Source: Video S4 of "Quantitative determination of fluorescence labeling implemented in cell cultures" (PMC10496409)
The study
The authors develop a way to measure what fraction of a protein carries a fluorescent dye, using two labeling reactions in sequence. They test it on the receptor TrkA in living SH-SY5Y cells transfected with human TrkA carrying a short S6 tag. The enzyme Sfp covalently attaches a CoA-linked dye to the tag.

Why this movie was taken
It is an example of two-color single-molecule imaging. Receptors were labeled with two dyes in the same reaction (100 nM Atto 565 and 200 nM Atto 488, 5 min). Both channels were filmed simultaneously by TIRF microscopy, which shows the basal membrane; this file is the Atto 565 channel alone. Gray: Atto 565 signal; dye can also stick to glass or to non-transfected cells. Yellow: cell contour and trajectories reconstructed with the TrackMate plugin. Single panel, 100 frames; the methods give a typical frame time of 56 ms (about 5.6 s in all), but no clock is printed. Scale bar 5 µm.

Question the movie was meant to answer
Can individual labeled receptors be detected and followed in this channel under these labeling conditions, and how do they move?

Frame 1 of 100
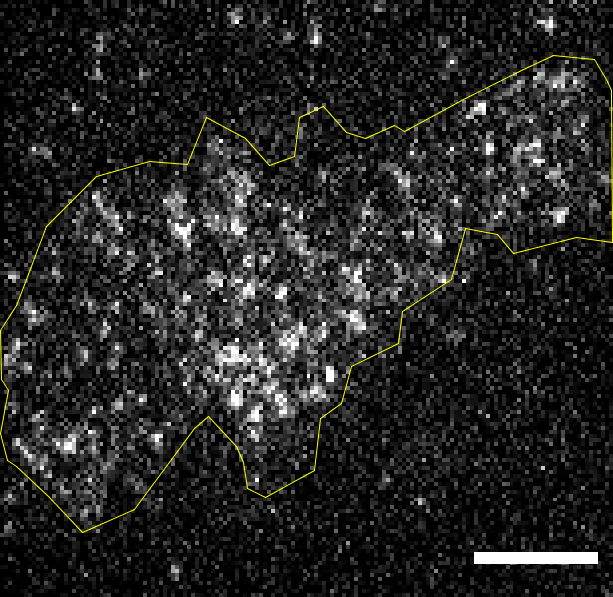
The basal membrane of this SH-SY5Y neuroblastoma cell carries TrkA, the single-pass receptor tyrosine kinase through which NGF signals survival and differentiation. In other work, TrkA diffuses laterally in the membrane, and NGF binding slows it, promotes active dimers and clusters, and leads to endocytosis. No ligand is mentioned here, so I read this as probably basal behaviour. Sfp transfers the dye-bearing arm of CoA onto a serine in the S6 tag, a covalent bond that should stay with the receptor as it moves. Atto 488 competes for the same tags at twice the concentration, so the Atto 565 signal reports only part of the labeled TrkA. The experiment asks whether these receptors can be followed one by one.

At this moment labeled TrkA is spread across the cell's adherent footprint, including its broad extension, with many diffraction-sized spots inside the contour and far fewer outside. Receptors look crowded in the lower central region, where spots merge; this could reflect local receptor density, closer membrane contact with the glass, or chance overlap, and does not demonstrate oligomers. The few spots outside the cell are probably dye stuck to glass, so some inside may be too. No trajectories exist yet, and mobility cannot be judged from one frame.

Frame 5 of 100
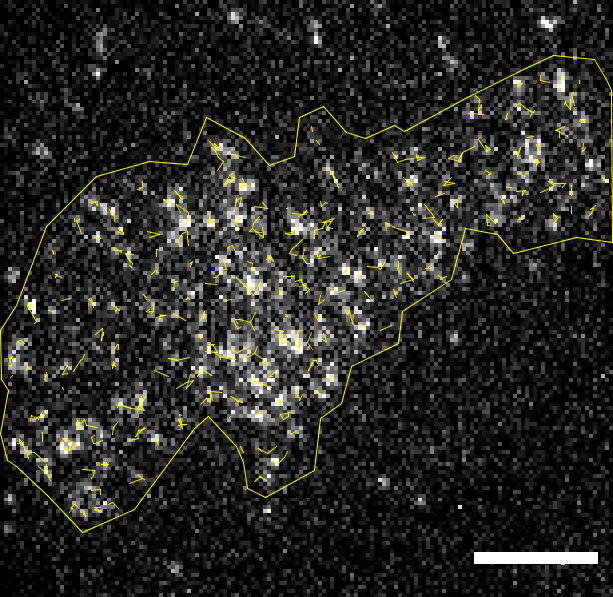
TrkA receptors are wandering within the basal membrane, as expected for single-pass proteins carried by thermal motion in a fluid bilayer. Over roughly 0.22 s, short trajectories have built up across the whole footprint, including the broad extension. Many bend or double back between steps, with no shared direction, which argues against flow or motor-driven transport over this interval. The longer steps cover a few tenths of a micrometre per frame; if the links are right, that is of the order of 0.1 to 1 µm²/s, plausible for a freely moving receptor, though a few steps cannot distinguish free from confined diffusion.

Several bright spots outside the cell stay in place meanwhile, supporting the earlier reading of dye stuck to glass and suggesting that the inside motion is not just localization error. In the still-crowded lower central region, neighbouring receptors may be swapped during linking, so the longest steps there are least trustworthy.

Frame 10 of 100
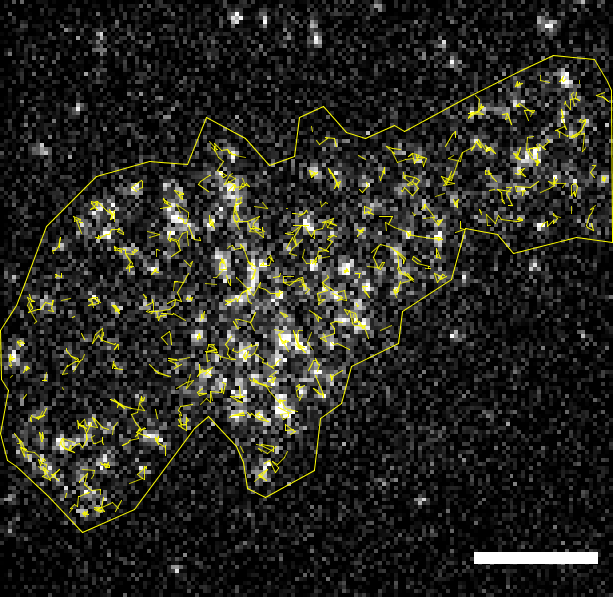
TrkA receptors keep exploring the basal membrane by what looks like random diffusion, and differences between them are starting to show. Over about 0.28 s more, some trajectories have folded into knots only a few tenths of a micrometre wide, while a few, such as those near the base of the broad extension, now span about 2 µm. Chance alone spreads such short random walks widely, so this does not yet prove separate mobile and confined populations; the longest excursions may also include links between neighbouring receptors.

In the crowded centre, many spots rearrange from frame to frame, but a few bright patches hold their place. The one just above the cell's lower projection contains a spot that stays within about 0.1 µm, far less than free diffusion would allow in this time. It could be TrkA held in a cluster, pit or cortical anchor, or dye stuck to the glass beneath the cell; broader patches could simply be several overlapping molecules.

Some short tracks have not grown and have no clear spot beneath them, so the display retains recently finished paths. Those receptors probably bleached, blinked or were missed, and the number of trajectories overstates the receptors visible now.

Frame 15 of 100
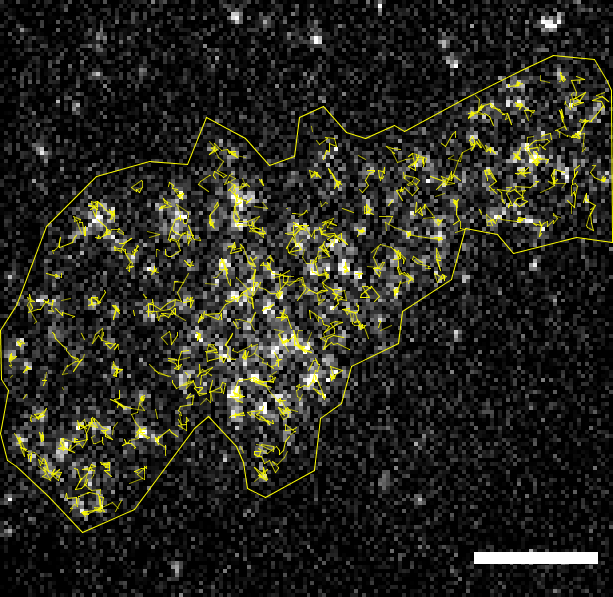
TrkA receptors continue their undirected wandering, and about 0.28 s more has mainly extended the existing pattern. New segments keep turning back and crossing older paths. In the lower-left lobe, tracks now enclose a loop about 1 µm wide, which a random walk can produce without any barrier guiding it.

The bright patches noted in the crowded centre now separate into moving and fixed parts. Around the one just above the cell's lower projection, the surrounding brightness disperses, but the spot at its core stays within about 0.1 µm throughout; a larger patch higher up persists for several frames before weakening. Mobile receptors that briefly overlap explain the changing parts, while the core is either TrkA that is held in place or dye on the glass.

The left interior remains sparsely populated. Even at the fast end of the rates estimated earlier, diffusion would carry a receptor only about 1 µm in this time, so the unevenness should persist. Looser membrane contact with the glass may contribute. Most bright spots outside still hold their places, but have no tracks, so tracking was probably restricted to the contour.

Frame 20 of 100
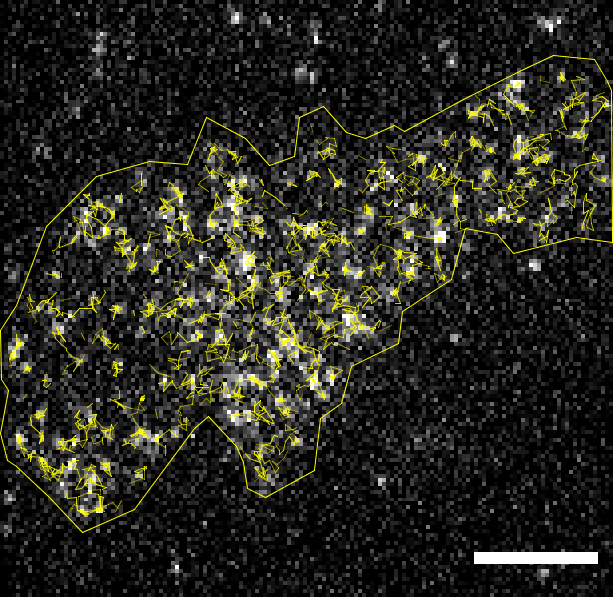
TrkA receptors are still diffusing without a common direction, and the crowded centre keeps reshuffling. There, a bright patch builds over two or three frames, then breaks up into separate spots by the end of this 0.28 s. This again fits receptors drifting into and out of the same diffraction-limited area better than a lasting cluster, although blinking could contribute.

A few signals behave differently. One spot at the cell's far left margin and another near the lower base of the extension stay close to where they were, with only compact paths. These could be TrkA held by the cortical cytoskeleton or in an endocytic pit, or dye stuck to the glass beneath the cell.

Outside the cell, the fixed spots are not constant: one left of the cell's upper edge has faded, and others have appeared above the cell. Dye probably blinks, bleaches or newly adsorbs there, so an ended track inside need not mean that a receptor has left the membrane.

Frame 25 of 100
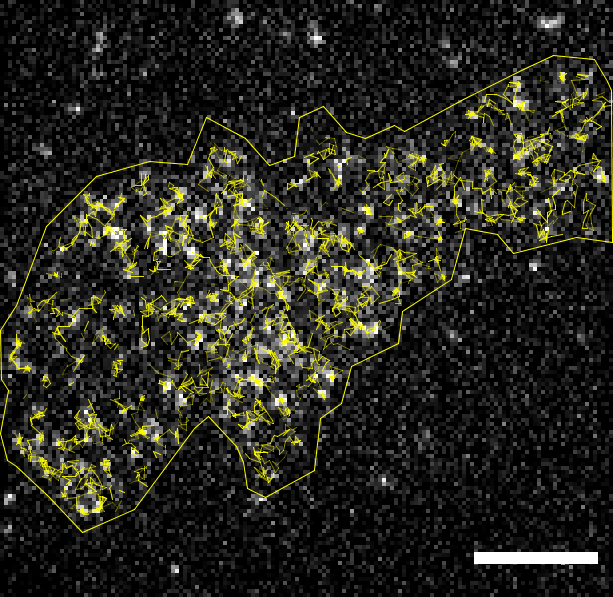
TrkA receptors are still diffusing without a shared direction, and the crowding keeps shifting. A bright patch in the upper centre lasts four or five frames, changing shape, then breaks into dimmer spots by the end of this 0.28 s. That outlasts most earlier overlaps, so brief co-confinement is possible, but several receptors drifting through the same spot would look similar. Meanwhile, brighter spots appear in the upper-left interior, where receptors probably diffused in or dye recovered from a dark state.

The two slow signals from the last note behave as fixed points. The one at the lower base of the extension holds its place, then drops to less than half its brightness in the last frame alone. One frame cannot separate a blink from bleaching, though either fits an immobile dye better than an escaping receptor. At the far left margin, the path now reaches about 1 µm to a neighbouring spot, but both spots stay lit where they were, so tracking probably joined two molecules and the case for a held receptor or stuck dye there stands.

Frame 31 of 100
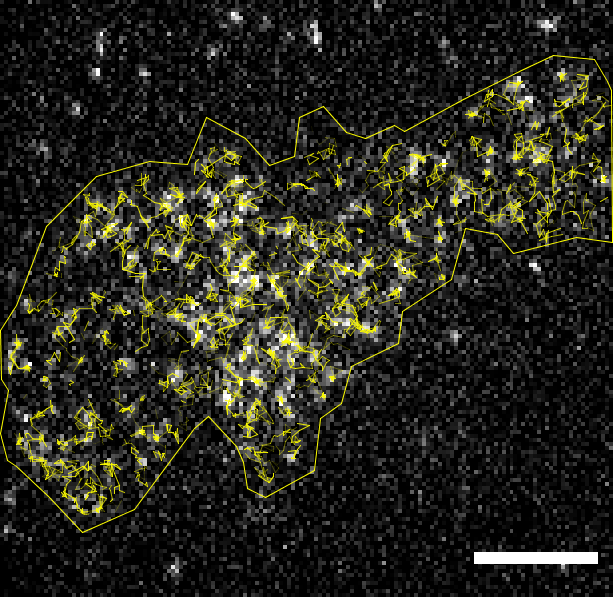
TrkA receptors keep diffusing without a shared direction over about 0.34 s, but one patch in the middle of the cell shows more persistence. It is distinct one frame into the interval and stays bright within roughly the same micrometre to the end, while its outline changes from frame to frame. That outlasts most earlier overlaps, so I give more weight to brief trapping, for instance by the cortical actin mesh or a forming pit. The unstable shape still fits receptors entering and leaving a dense area, perhaps where membrane lies closer to the glass. Below it, signal above the lower projection also strengthens in the last three frames.

At the lower base of the extension, the spot that had dropped out recovers in the first frame, at the same place and somewhat dimmer than before. That makes its loss a blink rather than escape. The far-left path has not spread beyond its earlier extent, as expected for fixed signals.

Every trajectory segment now fades as it ages, over about 30 frames or 1.7 s, whether or not its track has ended. The displayed paths therefore record recent motion, not the whole history of a receptor.

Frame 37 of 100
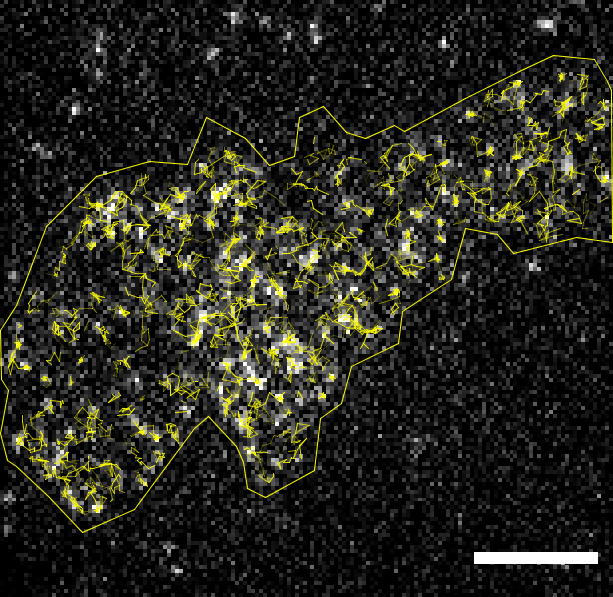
TrkA receptors keep diffusing without a shared direction, and the mid-cell patch I had given some weight to as brief trapping does not hold as a whole. Over about 0.34 s it stretches and shifts during the first three frames, then weakens into separate, dimmer spots. That again fits receptors passing through a dense area, or dyes blinking, better than a stable cluster or pit. The crowding above the lower projection lasts through the interval. Most of its bright points rearrange, but a few, including the core seen since the start, stay within about 0.1 µm, so mobile receptors probably pass around fixed ones, or around dye on the glass.

Two paths have thickened along strips only about 1 µm long, one just right of the mid-cell patch and another below and to its left. The second has a spot at its lower end in nearly the same place as since the beginning, and another bright signal about 0.7 µm above it. Its retraced strip may therefore be linking that hops between neighbours rather than one receptor moving in a corral. The far-left path has still not spread. Receptors in the upper-left interior have also built new tracks beneath bright spots.

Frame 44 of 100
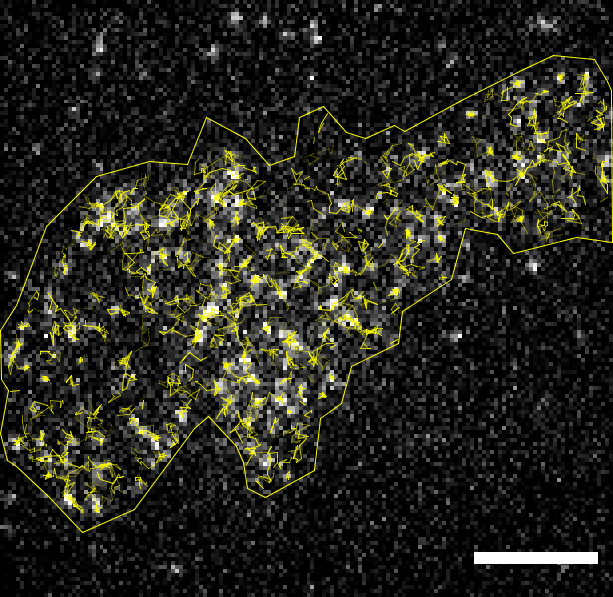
TrkA receptors keep diffusing without a shared direction, and over about 0.39 s the crowding above the lower projection builds up and then partly comes apart. Its signal gathers into three compact bright patches about four frames in, then weakens and spreads. At the end, bright points remain within about 0.1 µm of where two of the patches had stood, including the core seen since the start. Mobile receptors overlapping around fixed points fit this better than either chance overlap alone or one large cluster; the fixed points could be anchored TrkA or dye stuck to the glass.

Of the two possible confinement sites, the one below and left of the former mid-cell patch gains support: its signal stays bright throughout above a compact path. It is made of a lower spot that hardly moves and a brighter or dimmer neighbour about 0.7 µm above. Free diffusion even at the slow end of my estimated rates would carry a receptor about 0.4 µm in this time, so the lower spot is probably immobile. The other site's thickened strip has opened and thinned, but a compact signal remains there. The far-left path remains compact.

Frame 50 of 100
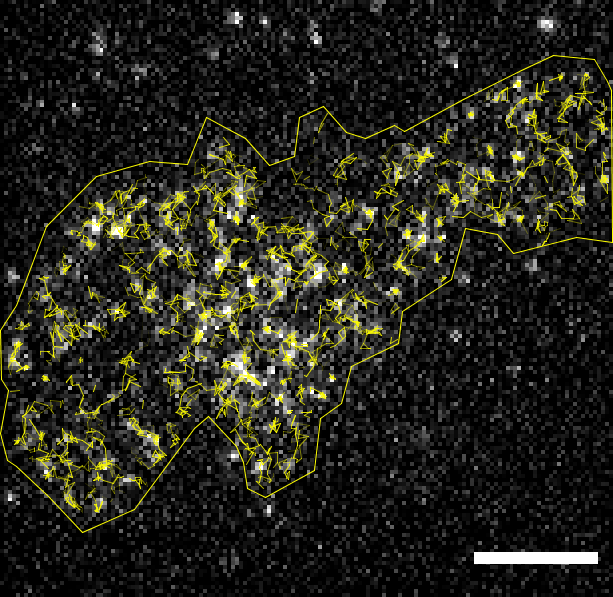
TrkA receptors keep diffusing without a shared direction, and the best candidate for a fixed site keeps its core while its surroundings change. Below and left of the former mid-cell patch, the lower spot holds its place and brightness throughout this 0.34 s. The neighbouring signal just above it stretches and then weakens, so the combined patch looks smaller at the end. The neighbour was probably a receptor or two passing by, or a dye that blinked; the persistent core fits tethered TrkA or dye on the glass. Internalization cannot be judged from such a short record, since in other cells clathrin-coated pits usually take tens of seconds to form and pinch off.

Just outside the cell, beside the lower projection, a bright spot switches on within one frame at the start of the interval, dims for two frames, then returns at the same place. Dye has probably landed on the glass there or left a dark state, and its blinking shows that a signal can come and go without any receptor moving.

Meanwhile, receptors crowd again above the lower projection: a patch grows over the last three or four frames near where earlier ones came apart. The far-left path remains compact over a bright signal.

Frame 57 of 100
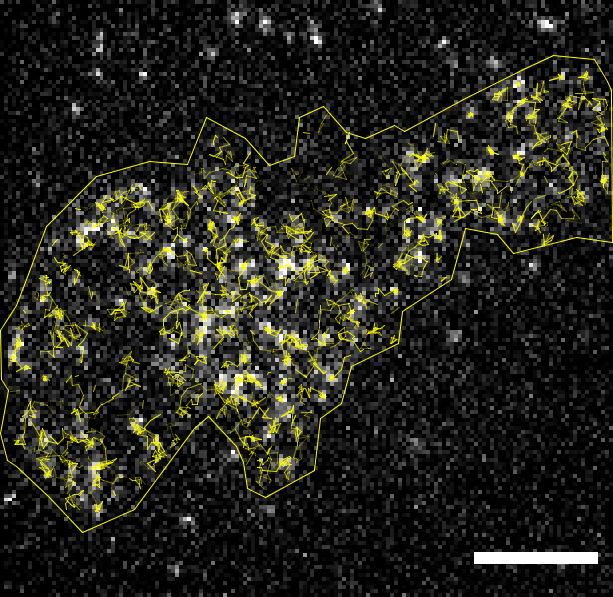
TrkA receptors keep diffusing without a shared direction over about 0.39 s, and the contrast between moving and fixed signals persists. The site below and left of the former mid-cell patch keeps a compact spot of nearly constant brightness in the same place. Tracks and neighbouring receptors around it change its apparent outline, but no loss and re-entry is needed to explain it. A receptor or small group tethered to the cortex would fit, as would dye on the glass.

Above the lower projection, the signal also dips, peaks about three frames in and recovers after a second dip, changing shape each time. A mature pit should look steadier, so this supports mobile receptors turning over in a region rich in TrkA or close to the glass. Within that region, individual points, including the core seen since the start, are still found in place.

The far-left path is still compact over bright signal, so local confinement, or dye stuck beneath the cell, remains possible there. The new spot on the glass beside the lower projection also holds its place.

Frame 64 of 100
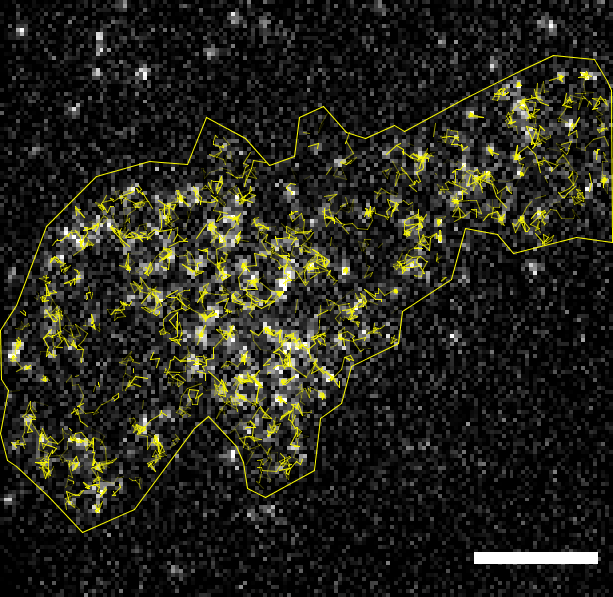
TrkA receptors keep diffusing without a shared direction, and over about 0.39 s their crowding shifts between the same few parts of the mid-cell membrane. Above the lower projection, signal spreads out, gathers again around mid-interval and is dimmer by the end, where tracks outline a loop about 1 µm wide. Near the former mid-cell patch, signal weakens and then returns as a narrow strip in the last two frames. Receptors moving through, with dye blinking, would explain both. The site below and left of the former mid-cell patch does not take part in this exchange: its spot stays within about 0.1 µm and fluctuates little in brightness, as an anchored receptor or stuck dye would.

A less steady signal lies in the lower-left lobe, beside the notch: it stays within roughly 1 µm for most of the interval over a compact knot of track, dimming at the end. One slowly moving or briefly corralled receptor could do this, as could dye on the glass. The far-left path remains compact over bright signal.

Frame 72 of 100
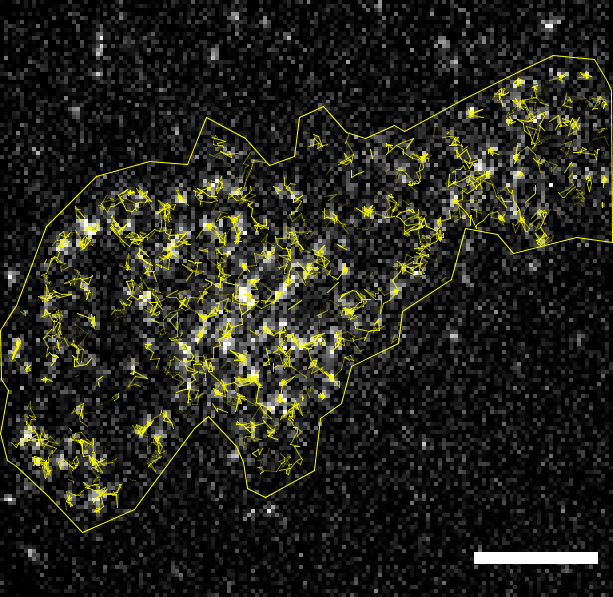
TrkA receptors keep diffusing without a shared direction over about 0.45 s, and the densest signal in mid-cell changes place. The narrow strip near the former mid-cell patch stays bright for roughly the first 0.3 s, keeping its position while its outline varies, then dims. As it weakens, a compact patch builds about 1.5 µm to its left over the last two or three frames. At my estimated rates one receptor would be unlikely to cover that distance so quickly, so different receptors probably gathered there, or dyes recovered from dark states, rather than one cluster moving.

At the lower base of the extension, the fixed spot that had blinked earlier falls to background by the end of the interval. After about 4 s at one place, this looks like bleaching of an immobile dye, whether on a held receptor or on the glass. Just outside the lower projection, the fixed spot on the glass loses about half its brightness within a frame or two but stays visible, as expected if one of several stuck dyes bleached.

Along the upper-left margin, receptors hold bright signal within a small region for most of the interval, with changing shapes. The far-left path is still compact above a signal that has dimmed by about a third.

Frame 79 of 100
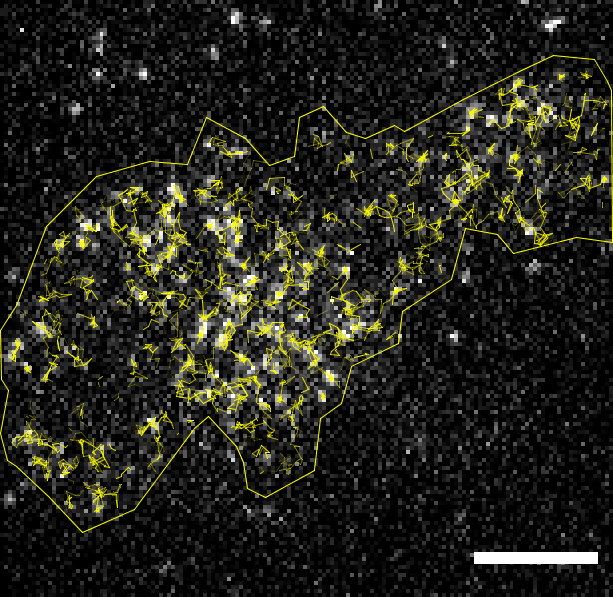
TrkA receptors keep diffusing without a shared direction over about 0.39 s, and the compact mid-cell patch from the last note does not last. It stretches and shifts within about two frames, returns as a slanting strip late in the interval, then dims. This again looks like receptors passing through a dense area, with blinking possibly contributing, more than one stable cluster. Below and to its left, two narrow signals about 1 µm apart stay side by side for the last four or five frames. The left one is the fixed spot already followed below and left of the former mid-cell patch, still within about 0.1 µm of its place. The right one arrived later and varies more, so a slow or briefly corralled receptor, or local exchange, could produce it.

At the far left margin, the dimmed signal brightens again over the same compact path without having gone dark. Blinking of one of several close dyes would do this, as would another receptor arriving. Signal also recovers over the compact knot beside the notch. Both sites remain compatible with confined TrkA or dye stuck beneath the cell.

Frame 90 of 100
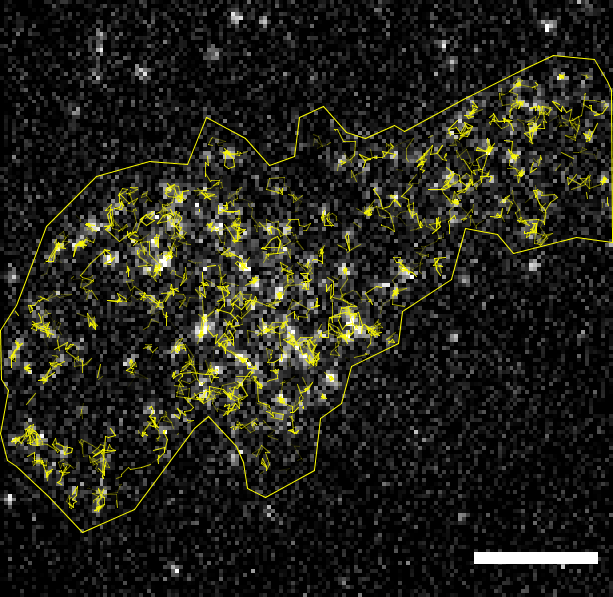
TrkA receptors keep diffusing without a shared direction over about 0.62 s, and the two narrow side-by-side signals in mid-cell part ways. The right one breaks up within a few frames, as mobile receptors would. The left one dips slightly, then brightens by about a quarter from mid-interval while staying within about 0.1 µm, so the two do not share a trap and the left site is probably immobile: anchored TrkA, perhaps joined by another receptor, or dye stuck to the glass.

A second immobile candidate lies just inside the cell's edge, above the lower projection on its right side. Its compact signal also stays within about 0.1 µm, whereas even the slow end of my estimated rates predicts about 0.5 µm. TrkA anchored to the cortex would fit, as would stuck dye.

In the lower-left lobe, a smooth arc of about 2 µm appears; one such path could be chance or mistaken linking rather than transport. The knot beside the notch has opened out, weakening its case for confinement. Labeled TrkA is also thinning unevenly: the lobe's signal is now less than half its starting value, while mid-cell has lost only about a fifth and the upper-left margin almost none. Local bleaching of few receptors, or their diffusing away, could explain this.

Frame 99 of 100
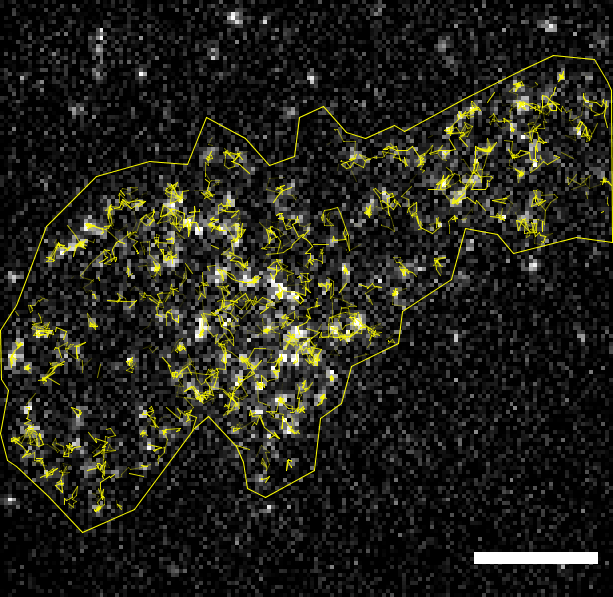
TrkA receptors still diffuse without a shared direction over about 0.5 s, but two signals barely move against this background. The left of the two narrow mid-cell signals stays within roughly 0.1 µm to the end, whereas even slow free diffusion at my estimated rates predicts about 0.45 µm. A receptor or small group tethered to cortical actin fits, though stuck dye remains possible. The signal just inside the edge above the lower projection also holds its place; it dims to about half in the first few frames, then recovers, as a blinking immobile dye would.

Elsewhere turnover continues. An upper-left patch changes shape and weakens late, while another gathers in mid-cell over the last few frames. The lower-left arc fades without continuing, so it gives no support for transport; a new path right of centre has steps near 1 µm, probably mistaken links.

Many receptors can therefore be followed briefly here, mostly moving randomly, but crowding limits identity.

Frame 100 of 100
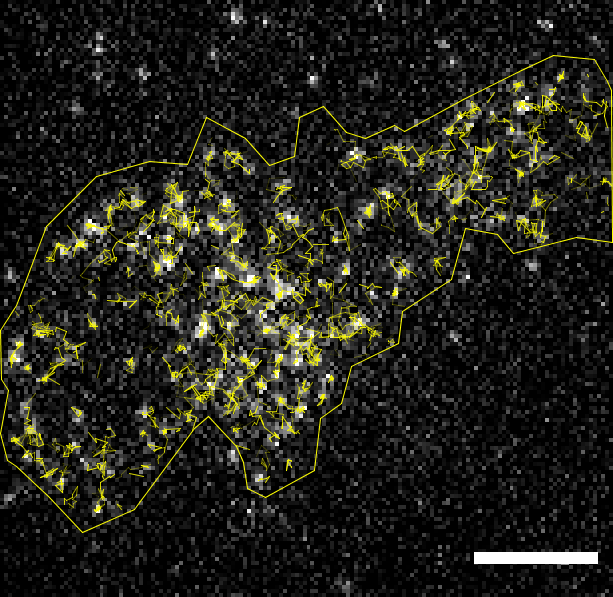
TrkA receptors had time for only one more step, about 56 ms, and their distribution has barely changed. At my estimated rates, free diffusion predicts typical displacements of 0.15 to 0.5 µm, consistent with dense patches in mid-cell and above the lower projection changing shape without relocating. The left mid-cell signal again holds its place, but one frame adds little to the case for tethering over stuck dye. The signal just inside the edge is weaker in this frame, a dip it has already recovered from before, so probably flicker.

Many receptors remain detectable in this last frame. The cell's Atto 565 signal has fallen by only about a quarter over 5.6 s, so bleaching has not emptied the membrane. Taken together, the movie shows that the labeled subset of TrkA can be followed over short stretches, mostly in undirected motion, alongside a minority of signals that stay fixed for a second or more. Fixed spots are similarly common on the bare glass, so many of those under the cell may be stuck dye. Crowding and blinking limit how long one receptor's identity is secure, and without a ligand comparison or the Atto 488 channel, neither dimerization nor signaling state can be inferred.

